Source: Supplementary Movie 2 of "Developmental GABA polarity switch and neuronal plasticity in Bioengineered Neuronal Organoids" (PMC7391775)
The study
The authors grow neuronal organoids from human induced pluripotent stem cells in a collagen I hydrogel, with a staged differentiation protocol meant to give neurons and glia. They use calcium imaging and electrical recordings to follow how neuronal network activity develops with culture age.

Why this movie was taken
It is an overview recording of calcium activity in one whole organoid (BENO 1) on culture day 27. The same organoid was also filmed on day 21 (Supplementary Movie 1), so this is a repeat at a later age. The organoid is loaded with the calcium dye Fluo-8-AM (green, brighter when calcium rises) and imaged by confocal microscopy during perfusion with artificial cerebrospinal fluid at 37 °C. No drug or electrical stimulation is stated for this movie. Single panel; the printed clock runs from 232.79 to 436.91 s, about 0.5 s per distinct frame (our estimate). Scale bar 100 µm.

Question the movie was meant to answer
What calcium activity, if any, occurs across the organoid at this age, where, how often, and how is its timing related between regions?

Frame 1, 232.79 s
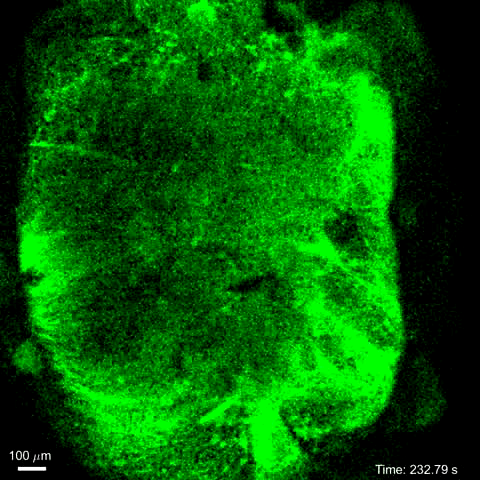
The organoid is a millimetre-scale piece of human neural tissue, in which iPSC-derived neural cells have settled and extended processes through a collagen I gel. At day 27 it probably still mixes progenitors with young neurons, and glia may be sparse. When a neuron fires, voltage-gated channels admit calcium, with glutamate receptors and internal stores able to add more. Fluo-8, trapped in cells after esterases cleave its AM group, brightens within a fraction of a second, then fades over seconds as pumps and exchangers clear the calcium. If synapses already link the cells, many should rise together; if not, they should flicker independently. In other immature networks GABA can also excite, because intracellular chloride is high. The recording, made without stated drug or stimulus, tests which of these patterns arises spontaneously.

For now the tissue gives only a baseline. Dye signal is strongest along the margins, in thick strands that are probably bundled processes or aligned cells, and in small soma-sized spots near one end, while the interior is dim and diffuse around a few dark, probably cell-free gaps. Because Fluo-8 is not ratiometric, the bright rim could reflect better dye loading, denser cells or higher calcium; only change over time will reveal activity.

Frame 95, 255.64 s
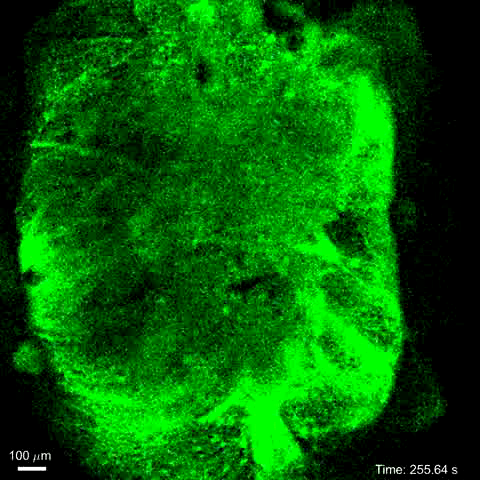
The organoid shows no clear network-wide calcium event over most of these 23 seconds: the margins, strands and dim interior keep their signal to within about 1%. Neurons here may be silent, or firing too sparsely to lift the signal of so much tissue. Brief single-cell transients could also be missed.

At 255.64 s, calcium starts to rise in two distant places within one frame. Fluo-8 signal climbs by roughly a third around the small oval gap, at the end with soma-sized spots, and by 15 to 25% in the tissue joining the thick strand at the opposite end. Faint fibres also brighten along one margin. The margin beside the oval gap has not yet changed. The tissue stays in register to within a micrometre, so sideways movement does not explain the rise, and the soma-sized spots probably blur because surrounding cells and processes brighten. This looks like the start of activity shared by both ends; a true transient should grow and then decay over seconds with the anatomy fixed.

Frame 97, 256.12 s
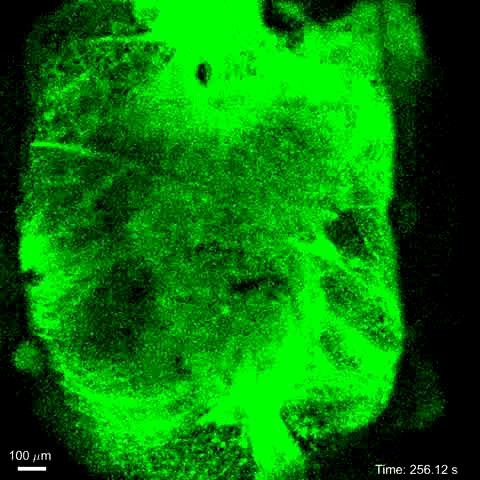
A large population of neurons is now firing almost together. Within about 0.5 s, Fluo-8 signal surges across roughly 900 µm of the oval-gap end, saturating much of it, so the true calcium peak is hidden. The margin beside that end and a dim sheet of tissue outside it, both unchanged one frame earlier, now join. The tissue next to the thick strand also surges, and a curved band through the deep interior, linking the two ends, rises by about half. A patch between the oval gap and the central gap, and the flank with the large gap, rise much less. Most of the organoid therefore takes part, though unevenly. The gaps and fibres stay in place, so this is calcium entry.

Astrocyte calcium waves in culture travel at about 9 to 23 µm/s (PMC5640625), too slow to cover this area in one or two frames. Recurrent excitatory synapses probably recruited the cells, though gap junctions or depolarising GABA could contribute. Both ends began rising in the same frame, so which led is unresolved, and one event cannot exclude coincidence.

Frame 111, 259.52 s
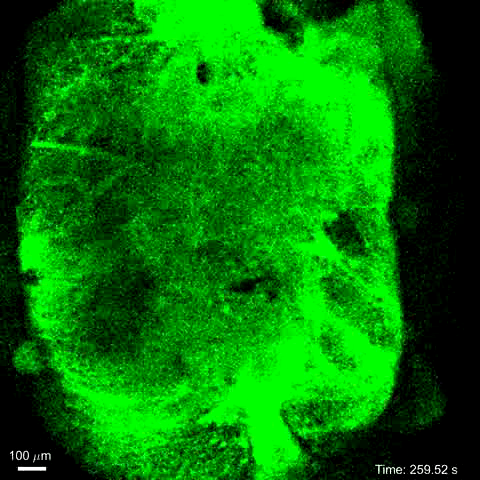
The neurons are now clearing the calcium from their shared burst. Around the small oval gap, Fluo-8 signal stays near its peak for about half a second, then falls to roughly three quarters of its peak excess by 259.52 s, and the saturated zone there turns grainy. The band through the deep interior falls in step. The tissue joining the thick strand keeps about nine tenths of its excess, and the margin beside the oval gap is still at the display ceiling, as is the strand itself.

A rise within about a second and a fall over several seconds fits a brief burst. Firing has probably stopped or thinned out while membrane pumps, sodium–calcium exchange and uptake into the endoplasmic reticulum remove calcium. Dye binding slows the fall, and some residual firing could too. The bright zone's retreat need not be a wave, since less saturated tissue drops below the ceiling first.

The gaps and fibres stay put, which supports a true transient. No second burst appears.

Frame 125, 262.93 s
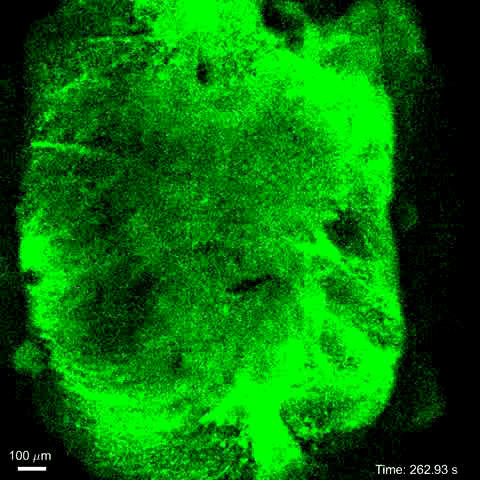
The neurons are still clearing calcium from the burst, steadily rather than in steps. About seven seconds after the surge, Fluo-8 signal around the oval gap retains roughly half of its peak excess, and the saturated tissue at that end is breaking up into grainy texture. The band through the deep interior has fallen about as far. The tissue joining the thick strand lags, with about four fifths of its excess left, and the margin beside the oval gap and the strand itself remain largely saturated, so their recovery cannot yet be timed.

A smooth, slowing decline is expected as calcium falls and pumps have less to remove. The lag near the strand could mean a larger calcium load, longer firing or slower clearance there, but clipping at the ceiling also delays apparent recovery. No region flares again, so the network is in a pause. Depleted transmitter vesicles and calcium-activated potassium currents often enforce such pauses in other bursting cultures, and probably contribute here, but dye signal alone cannot show this.

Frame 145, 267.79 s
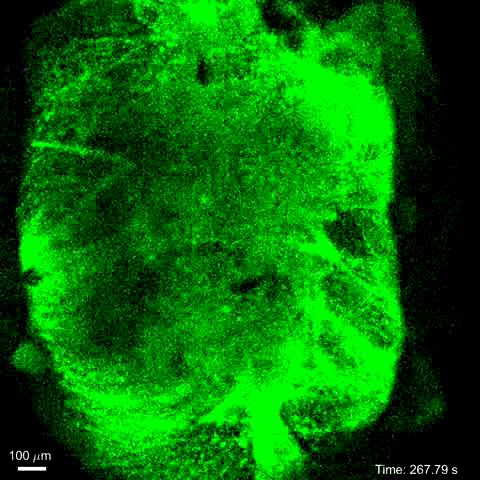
The neurons stay in the pause after their burst, and calcium keeps falling. Nearly 12 seconds after the surge, Fluo-8 signal around the oval gap is down to about a third of its peak excess, and the once-saturated tissue at that end shows more grainy, partly dim texture. The tissue joining the thick strand still holds about 60% of its excess, while the margin beside the oval gap has barely left the display ceiling. The oval-gap interior had halved within about seven seconds, so recovery differs between regions, partly because clipping hides how high the brightest tissue rose. Slow extrusion by pumps, calcium leaving internal stores, or sparse residual firing could each sustain the slower parts.

No region flares again, so the network has not re-ignited. The thick strand and parts of the margin remain saturated, which would hide modest activity there. A few soma-sized spots stand out in the interior, but they flicker with the noise and may simply emerge as the surrounding haze fades.

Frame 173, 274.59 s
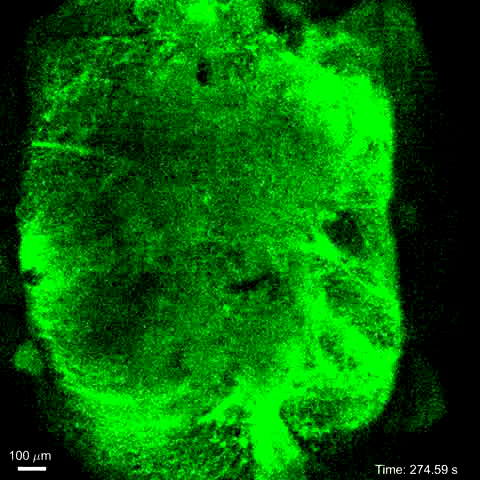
The network remains in its pause, but its tissue is not yet at rest. By about 18 seconds after the surge, Fluo-8 signal around the oval gap has fallen to about a fifth of its peak excess. The tissue joining the thick strand still holds about two fifths, and the margin beside the oval gap, only now leaving the display ceiling, about nine tenths. This slow loss, with no regional flare, fits continued extrusion or slow release from internal stores more than renewed synchronous firing, although sparse firing could be hidden. The laggard regions may have taken on more calcium, or may clear it more slowly.

Two soma-sized spots in the interior keep their positions, so they are probably real, perhaps dye-rich cell bodies, rather than noise as I suggested. Neither shows a clear calcium transient. Because much of the burst's calcium has yet to leave the margin and the strand end, this pause cannot show whether clearance limits when the next burst can start.

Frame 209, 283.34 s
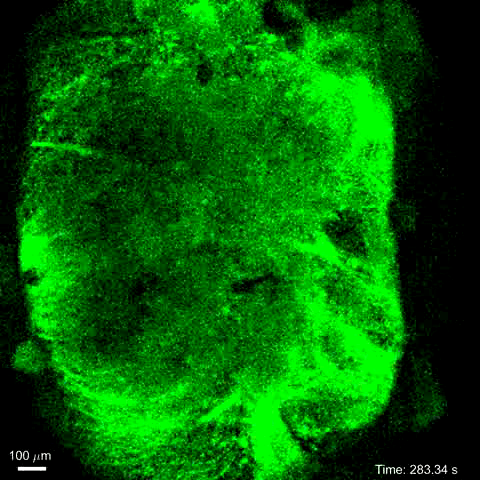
The network stays in its pause, now about 27 seconds after the burst, with no region brightening as a population. The margin beside the burst zone now loses Fluo-8 signal fastest, falling from about nine tenths to under three fifths of its apparent excess as grainy texture spreads into its saturated core. The tissue joining the thick strand falls from about two fifths to one fifth, while the interior around the oval gap has little left to lose. The margin probably started furthest above the display ceiling, so its recovery shows late; slow extrusion or release from internal stores could contribute.

The pause now outlasts the roughly 23 quiet seconds recorded before the burst, so any repeat comes at intervals longer than 27 seconds. Recovery of synapses and excitability may set that interval, or the network may await a chance coincidence of firing in a few cells.

One interior soma-sized spot fades in and out within the noise, which gives no evidence of a single-cell calcium transient.

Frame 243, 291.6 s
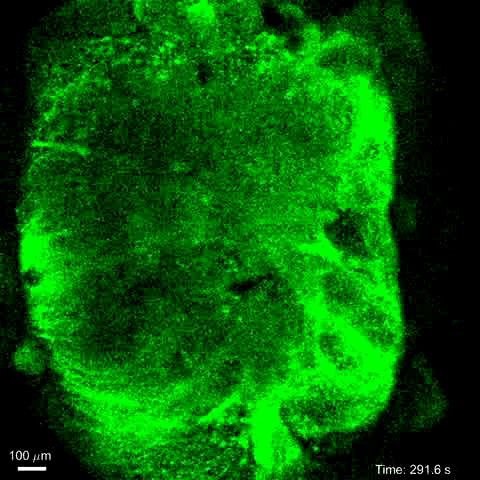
The network stays in its pause. More than 35 seconds after the burst by the clock, no region brightens as a population, so the interval to any repeat is longer still. Until 291.11 s calcium keeps draining slowly: the margin beside the burst zone falls from nearly three fifths to about a third of its apparent excess, and the tissue joining the thick strand to about an eighth.

Between 291.11 and 291.6 s the remaining excess in both places vanishes in a single frame. Pumps and exchangers that had been working over many seconds could not finish that suddenly, so the step is not calcium clearance. Either imaging conditions changed or the recording skips some time here; at the preceding rate, roughly 15 to 30 seconds would have been needed. If time is missing, the clock understates this pause, and any activity in the gap is lost. The gaps and fibres stay in place across the step. Soma-sized spots show no clear rise and decay of their own.

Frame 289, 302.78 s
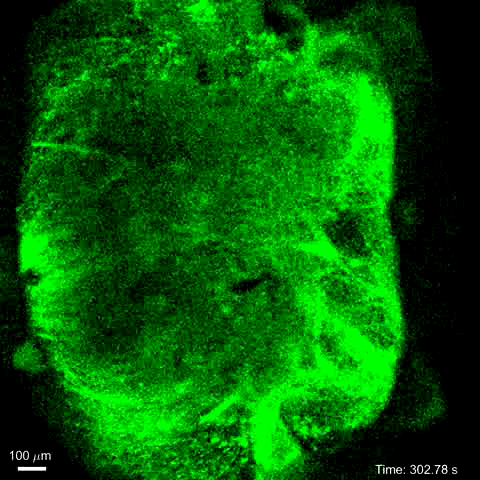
The neurons remain between population bursts, nearly 47 seconds after the last one by the clock, or longer if recording was interrupted at the one-frame step before 291.6 s. No region shows a shared rise and decay of Fluo-8 signal, so the organoid has produced one clear multi-regional event in 70 recorded seconds. If it bursts repeatedly, the interval is at least this long, and one event cannot show whether it is regular.

Calcium in the former burst zone is now steady and back at its pre-burst level: the interior around the oval gap, the adjoining margin and the tissue joining the thick strand all match the first 23 seconds to within a few percent. The margin's saturated core is therefore its resting appearance, from dense cells, heavy dye loading or high resting calcium, rather than leftover calcium from the burst.

A few soma-sized spots beside the central gap wax and wane between frames without a resolvable transient. Sparse firing could still be hidden in the noise or in saturated tissue.

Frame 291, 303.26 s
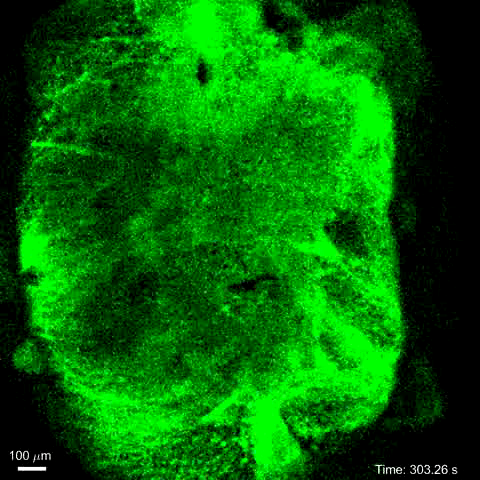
The neurons have begun a second shared calcium event, about 47 seconds after the onset of the first by the clock. Within half a second, Fluo-8 signal around the oval gap climbs to about two thirds of the peak it reached in the first burst, and spreads as a broad haze several hundred micrometres into the interior. Other regions have only started: the margin beside that end, the curved band through the deep interior and the tissue joining the thick strand are each at roughly a tenth to a quarter of their first-burst rise.

The oval-gap end therefore leads this event, unlike the first, when both ends were equally far along in their first frame. The same regions engage again, which makes chance coincidence less likely and suggests one circuit, probably driven by recurrent excitation after recovery from the pause. One interval cannot establish a rhythm. The soma-sized spots again merge into the haze, as expected when calcium rises in surrounding cells and processes.

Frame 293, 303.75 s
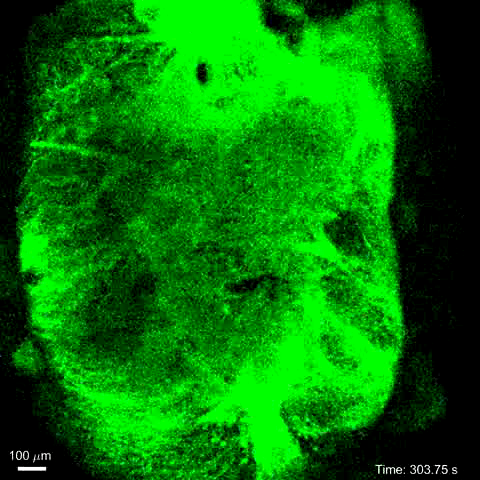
The second burst is now in full swing: neurons at both ends of the organoid add calcium together, taking Fluo-8 signal around the oval gap from a haze to near saturation across roughly 900 µm. The tissue joining the thick strand at the opposite end also saturates. The margin and the dim sheet outside the oval-gap end surge in this frame, and the curved band through the deep interior brightens between the two ends. The rise again takes two frames, a partial step and then a surge. This build-up over about a second fits neurons recruiting one another through recurrent excitation, or repeated spikes adding calcium faster than pumps remove it.

Most of the gain in the tissue joining the strand comes in this frame, about half a second after the oval-gap end had largely risen. The two lie nearly a millimetre apart, so activity probably spread at a millimetre per second or faster. The patch between the oval and central gaps and the flank with the large gap again change little, perhaps because active neurons or their connections are sparse there. The gaps stay fixed, which argues against movement as the main cause.

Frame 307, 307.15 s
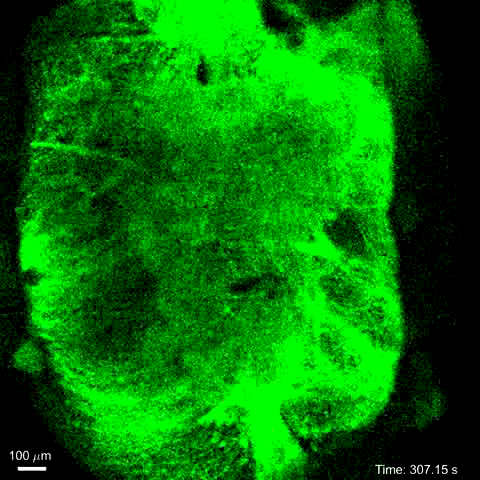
The neurons have ended their second burst and are clearing calcium again. Around the oval gap, Fluo-8 signal stays near its peak for about a second, falls clearly by 305.69 s, and reaches about two thirds of its peak excess by 307.15 s, close to its state 3.4 seconds after the first surge. The deep interior band falls alongside. The tissue joining the thick strand has already lost about a fifth of its excess, and the margin beside the oval gap about an eighth. Both lost less by this point after the first burst, when the margin stayed at the display ceiling.

The oval-gap end thus repeats itself closely, while the margin and strand end probably took on less calcium this time, perhaps because synapses or excitability had not fully recovered. Firing probably stopped by itself through synaptic depression or calcium-activated potassium currents, with extrusion and store uptake then setting the decay. The brief plateau could mean spiking continued for up to a second, but clipping could also flatten the peak. No delayed wave crosses the flank with the large gap.

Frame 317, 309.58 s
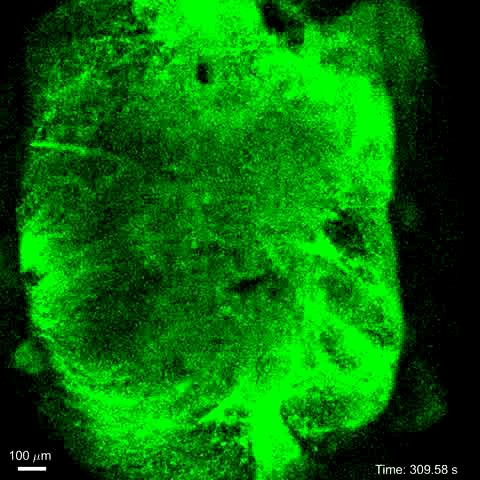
The neurons keep clearing calcium from the second burst, and the network does not re-ignite. Almost six seconds after the surge, Fluo-8 signal around the oval gap has fallen to about half of its peak excess, and the saturated core of the adjoining margin is breaking into grain at its inner edge. The tissue joining the thick strand is down to about three fifths. The loss is gradual, with no moving front, so cells across these regions are probably each restoring calcium through pumps, exchangers and store uptake rather than handing activity on to neighbours.

The oval-gap end is close to its state at the same delay after the first burst. The strand end and margin are further along than they were then, which fits a smaller calcium load there. A soma-sized spot in the interior stands out again as the haze around it fades. It shows no clear transient of its own, so it is probably a dye-rich cell body unmasked by falling calcium in its surroundings. The thick strand itself stays too saturated to time.

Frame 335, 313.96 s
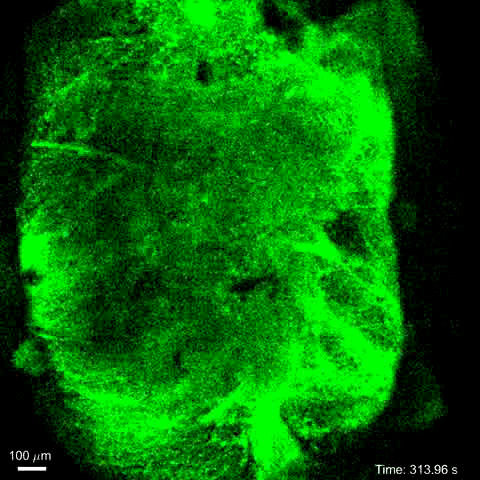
The neurons remain in the pause after their second burst, with calcium still falling about 10 seconds after the surge. At the oval-gap end, much of the tissue that was saturated at 309.58 s has become grainy, and Fluo-8 signal around the gap is down to about a third of its peak excess. The neighbouring margin, at about two thirds, also loses saturation at its inner edge. At the opposite end, the tissue joining the thick strand dims to about two fifths, enough for separate bands to show, probably bundled processes or aligned cells. The two ends now recover over a similar period, as expected if they shared one brief burst and each cell then cleared its own calcium. After the first burst the strand end lagged much further behind, so its calcium load was probably larger then.

No region re-ignites, so the network is probably still refractory or lacks enough firing to recruit it. A soma-sized spot beside the central gap varies in brightness from frame to frame, within the noise, so it gives no evidence of single-cell firing.

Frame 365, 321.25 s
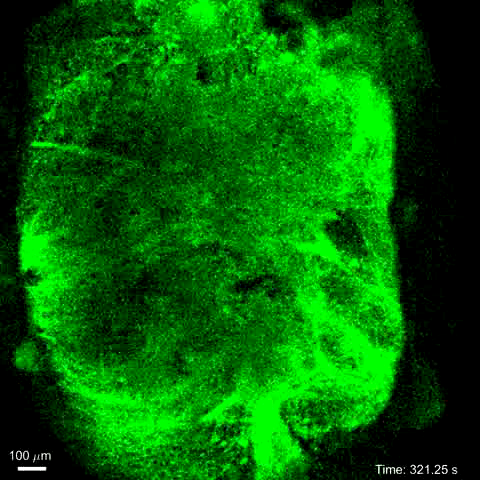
The neurons are still in the pause after their second burst, with calcium close to its resting level around the oval gap. About 17 seconds after the surge, Fluo-8 signal there is at about a seventh of its peak excess, the tissue joining the thick strand at a fifth, and the neighbouring margin at a third. The loss is gradual, in place and without a front, so each cell is probably finishing its own clearance by slow extrusion, while late release from stores or sparse firing could stretch the tail. The first burst left far more behind at this delay, with nearly all of the margin's apparent excess and over two fifths of the strand end's. That suggests the second burst loaded those regions with less calcium.

Soma-sized spots stand out again beside the oval gap and next to the thick strand, probably unmasked by falling calcium in the surrounding processes. A spot in the deeper interior keeps its position and only flickers, so no single-cell transient is resolved. No region re-ignites. Calcium at the oval-gap end, where this burst began, has again largely recovered without triggering another, so something slower than local clearance, perhaps synaptic recovery or chance recruitment, probably sets the interval.

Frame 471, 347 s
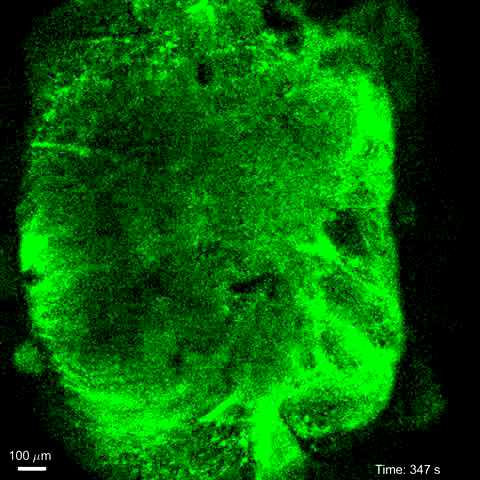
The network stays in its pause, now almost 44 seconds after the second burst began, and no region brightens as a population. Its neurons finish the last of their clearance early in this interval: the margin between the oval gap and the organoid edge drops from about a third to a tenth of its excess within roughly ten seconds, and the strand end approaches baseline with it. Fluo-8 signal then changes little. The decline levels off smoothly, as expected when slow extrusion returns cells to a resting level; the tail after the first burst was longer and was cut off by an abrupt step, so the two cannot be matched in full.

The first two bursts began about 47.6 seconds apart by the clock, and further apart if recording was interrupted before 291.6 s. The tissue is therefore near or before the point where a regular rhythm would predict a third. Calcium shows no gradual climb toward it. Any recovery now under way, perhaps of vesicle pools or membrane excitability, is not visible as bulk calcium. Sparse firing could still be building unseen, and soma-sized spots near both ends show no resolvable transients.

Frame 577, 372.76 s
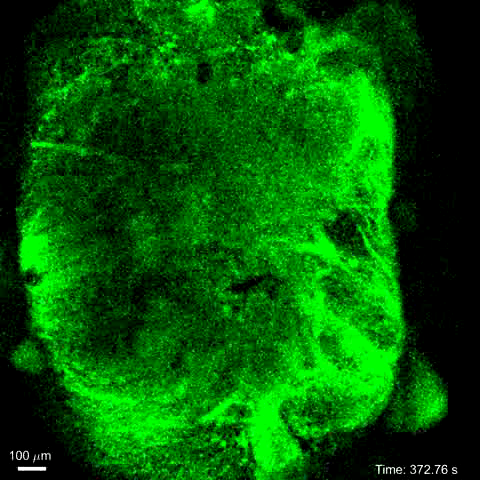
A small lobe of tissue outside the far flank, near the strand end, now fires on its own. At about 371.3 s, after staying dim through both network bursts, its Fluo-8 signal climbs roughly sixfold within a second across some 200 to 300 µm. Fine fibres that run from the lobe along the flank and past the large gap, about 500 µm long, brighten at nearly the same time. The tissue does not move, and its surroundings keep their signal, so this is calcium entry rather than a change of focus. The fibres are probably axons or bundled processes of the lobe's cells, carrying the spikes into the main tissue, or bringing input to it; the frames are too coarse to show direction.

Neither main end responds, so any connection is too weak to ignite them, or they are not excitable enough. Nearly 70 seconds after the second burst began, the oval-gap end and strand end hold near baseline, with no peak or slow tail around 351 s. A fixed 47.6-second period is therefore excluded, unless the interruption before 291.6 s made the real interval longer.

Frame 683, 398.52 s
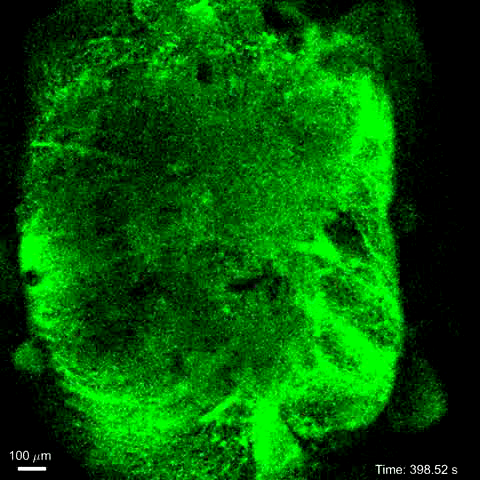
The lobe outside the far flank completes one calcium transient and fires a second. Its Fluo-8 signal decays smoothly over about 15 seconds, then jumps again at 387.3 s, 16 seconds after the first onset, to nearly the same peak, and decays once more with a time constant of 6 to 10 seconds. The fibres running from it past the large gap rise and fall with it both times, while the tissue beside them barely changes and nothing shifts. A sharp rise with a slow, repeated decay, confined to the lobe and its fibres, is the signature of synchronous firing in a local group of cells whose processes carry the activity. It overturns the focus shift I would otherwise have to suspect.

The main network stays silent about 95 seconds after the second burst began: the oval-gap end and the tissue joining the thick strand change by no more than about one percent at either lobe event. The lobe therefore acts as a separate oscillator, too weakly coupled to ignite its neighbours, or linked through cells that are not yet excitable. The main pause is now about twice the clock interval between bursts, so burst timing there is not regular by the clock, although lost excitability or tissue health could also explain it.

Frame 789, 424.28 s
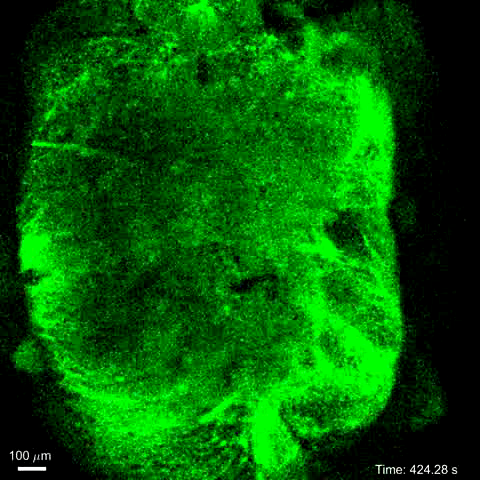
The main network stays silent, and its pause now reaches about 121 seconds from the onset of the second burst, roughly two and a half times the clock interval between the two bursts. Fluo-8 signal around the oval gap and in the tissue joining the thick strand shows neither a surge nor the slow tail that followed each burst. Small abrupt steps in diffuse signal affect the whole dim interior at once and have no decay, so they are imaging changes rather than firing.

The lobe outside the far flank finishes clearing calcium from its second transient, reaching its resting level by about 407 s, and its fibres fade with it. It does not fire a third time, although more than 16 seconds pass, so its two events look like a short pair rather than a sustained rhythm.

The main network has produced two shared events in about 191 recorded seconds, which fits irregular or clustered bursting better than a steady rhythm. Ignition probably depends on chance firing in enough cells at once, although a decline in excitability or tissue health would look the same. The oval-gap end keeps its resting signal, so severe bleaching is unlikely to hide a third burst.

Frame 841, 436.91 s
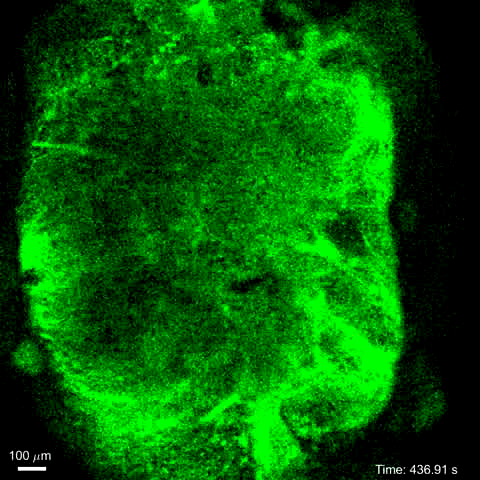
The network stays silent to the end of the recording, about 134 seconds after the second burst began. Fluo-8 signal around the oval gap and beside the thick strand shows no surge or slow tail, the lobe outside the far flank stays at rest, and the soma-sized spot beside the central gap keeps its place, varying only with the flicker around it.

In 204 clock seconds the main tissue therefore produced two shared calcium events, 47.6 seconds apart by the clock, and the lobe produced two of its own, 16 seconds apart. Each shared event recruited both ends and a band of interior between them within about a second, faster than astrocyte waves, so connected neurons probably drove them. Recurrent synaptic excitation is the likeliest link, but without blockers, gap junctions or depolarising GABA remain possible. I called the first event network-wide, but multi-regional is safer: the patch between the oval and central gaps and the flank with the large gap rose little, and the lobe not at all. The lobe's own firing shows that cells outside the shared bursts can be active yet weakly connected. With one interval and a long silence, the movie cannot separate rare chance ignition from declining excitability.

